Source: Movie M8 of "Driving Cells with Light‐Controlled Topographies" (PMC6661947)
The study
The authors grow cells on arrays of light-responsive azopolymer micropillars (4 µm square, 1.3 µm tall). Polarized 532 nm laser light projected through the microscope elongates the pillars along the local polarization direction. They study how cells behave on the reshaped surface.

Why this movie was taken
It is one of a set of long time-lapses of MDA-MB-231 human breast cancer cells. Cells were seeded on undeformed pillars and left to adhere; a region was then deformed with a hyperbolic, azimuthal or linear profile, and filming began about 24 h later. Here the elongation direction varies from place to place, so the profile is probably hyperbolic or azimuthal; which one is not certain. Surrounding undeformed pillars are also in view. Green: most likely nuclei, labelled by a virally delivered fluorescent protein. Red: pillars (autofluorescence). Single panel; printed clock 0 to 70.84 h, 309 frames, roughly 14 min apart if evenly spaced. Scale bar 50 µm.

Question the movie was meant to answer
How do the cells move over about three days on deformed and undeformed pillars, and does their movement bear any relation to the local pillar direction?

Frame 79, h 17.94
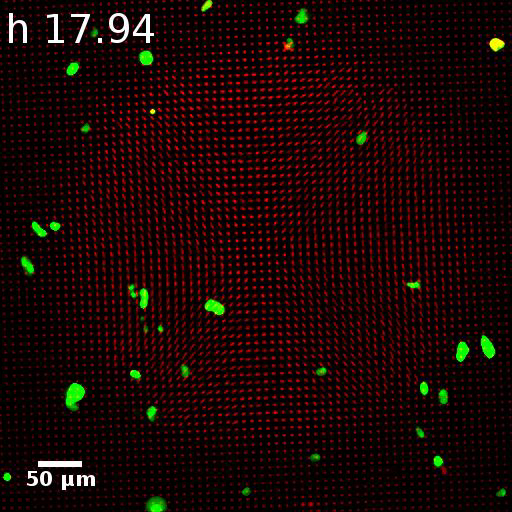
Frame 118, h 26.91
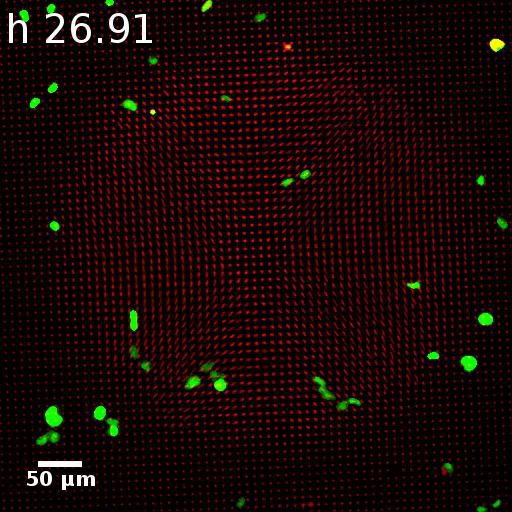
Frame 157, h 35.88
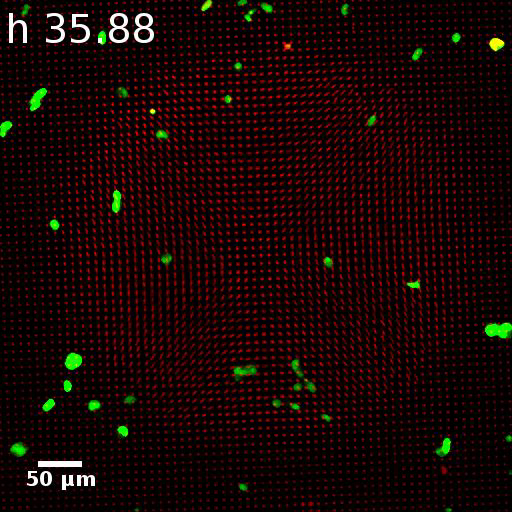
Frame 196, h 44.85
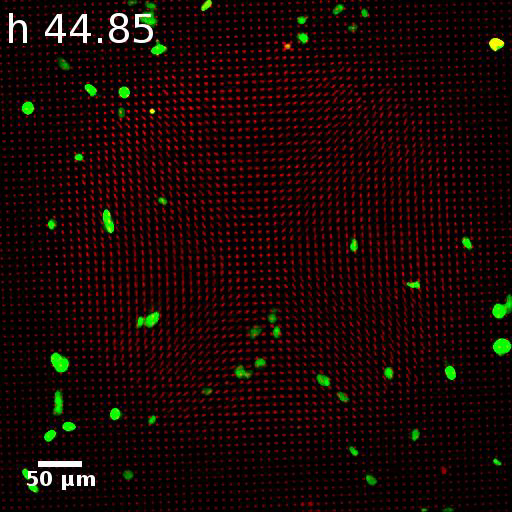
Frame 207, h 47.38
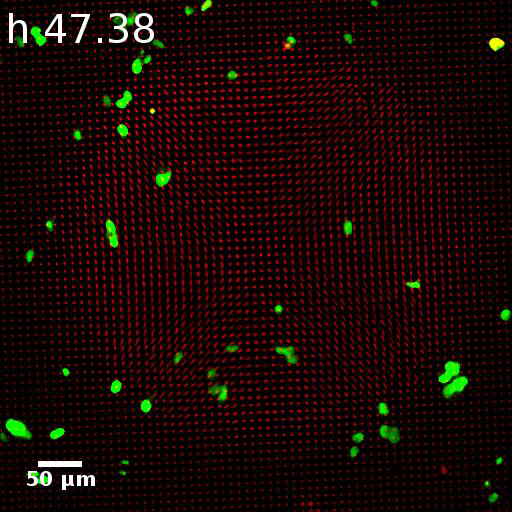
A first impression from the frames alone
One compact nucleus barely moves for about 36 h among crawling neighbours. Seen: a round nucleus lies at nearly the same place in every contact-sheet frame from 16.10 to about 52.44 h, shifting by only a few µm. Neighbours come and go at a typical 17 to 20 µm/h. It keeps its signal but looks smaller and dimmer from about 46 h. The earlier notes missed it. Known: MDA-MB-231 cells are usually motile and proliferative. Inference: it may be a dormant, senescent or strongly anchored cell, a dead adherent remnant, or a site that repeatedly holds cells. If alive, it is a non-motile state within a migrating population.

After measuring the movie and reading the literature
Motionless nucleus is probably a dying cell
One cancer-cell nucleus sat almost still for about 37 hours among crawling neighbours, shrank without being touched, and travelled again only after another cell reached it; a dying or dead cell fits this best, but no test of life or death was possible.

First, what is missing. The movie shows only nuclei and pillars, so no test of life, death, arrest or uptake was possible. What follows concerns one nucleus in one movie.

The observation is right. Between 16.1 and 52.9 h one compact nucleus just outside the left edge of the patch stays put, found in 161 of 161 frames. For its main quiet stretch its position varies by about half a micrometre, while other nuclei move at a median of about 21 µm/h. It is not a place that traps cells: earlier nuclei cross the spot, and its pillars look normal by eye afterwards. It is not fixed dirt: it separates from a pair of touching nuclei at about 14–16 h.

A dying or dead cell fits best, at about 65%. Its shape residual is 0.108, close to one piece of debris (0.104) and below the 5th percentile of isolated moving nuclei (0.128); a nucleus beside it scored 0.259. Between 42.8 and 46.9 h its bright core halves, its signal falls by about 30% and it shifts about 6 µm, with no other nucleus within 50 µm and debris brightness unchanged. It travels again only after an apparently dividing neighbour reaches it at about 53 h, then appears as a small bright point with a dim tail.

Several measurements go against this. It jitters about twice as much as debris, and the steadier debris piece has less than half its residual (0.046). About 8% of very slow live-nucleus steps are as rigid. Its signal holds nearly steady for 27 h, and after contact it moves as fast as its neighbours. Its steps correlate with one neighbour (0.58/0.63) but as much with another (0.65/0.56), so towing is an inference. A living, arrested cell that resumed crawling remains possible at about 20%. The core is saturated, and whether death came at 16 h or at 43–47 h cannot be decided.

None of three other MDA-MB-231 movies repeats it. M7 has a loosely similar but more jittery nucleus that later fades; the other two have none that last. Fig. 2e contains a compact track at the matching place for that M7 nucleus, and Fig. S5 reports a few per cent of cells dying. The passages read mention no stationary nuclei. Uptake of dead cells by ordinary neighbours is known, as is variable motility in this line. The event is real, single and probably ordinary.

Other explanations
1) Live, arrested or senescent cell that resumed migration after contact: about 20%. For: steady H2B signal, smooth nucleus, normal speed after contact, jitter above debris. Against: rigid shape, uncontacted shrinkage, no recovery of core size (26–27 px at frames 258–266).
2) Live arrested cell that died only at frames 187–205: included in the best explanation; the pixels cannot separate it from earlier death.
3) A surface site that repeatedly holds cells: under 3%. One object throughout; other nuclei cross the site in frames 1–60 without stopping; pillars there look intact by eye once it has left.
4) Fixed debris or reflection: about 2%. The object separates from a pair of touching nuclei at frames 61–71 and later moves; debris does neither.
5) Prolonged mitotic arrest: under 5%. No metaphase plate or division of the object is seen, but saturation limits this.

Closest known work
Nearest opened: PMC6695441, non-professional phagocytosis of dead cells by 21 normal tissue cell lines, citing the same in cancer cells. Same: ordinary cells take up dead neighbours. Differs: heat-killed cells, fixed end points, no long stationary phase. What is left as new is only the sequence in one cell: long stillness, uncontacted shrinkage, then movement with neighbours; uptake itself is not shown here.
PMC6661947 (opened, source): counts apoptosis and plots a confined track, but does not follow a stationary nucleus.
PMC4343191 (opened): less and more motile MDA-MB-231 cells under TGF-beta. Same: variable motility in this line. Differs: a range of speeds, not 37 h immobility.
PMC9198021 (abstract only): reversible quiescence in other cancer lines, induced by hypoxia and serum starvation.

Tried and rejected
Different cells passing through one spot: rejected by gap-free tracking. Holding site or pillar defect: not supported. Drift, repeated frames, bleaching: rejected using debris and pillars. Nuclear contact as the cause of the 43–47 h shrinkage: no nucleus within 50 µm. Proving towing by one neighbour: failed, since the second neighbour correlates as well. A second slow object at the right edge (frames 192–290) is smaller (41 px), dims, and keeps changing shape (residual 0.27), so it is not the same behaviour. The longest static runs in s010 and s011 are fixed objects, taken as debris; the large one in s011 is visited by cells.

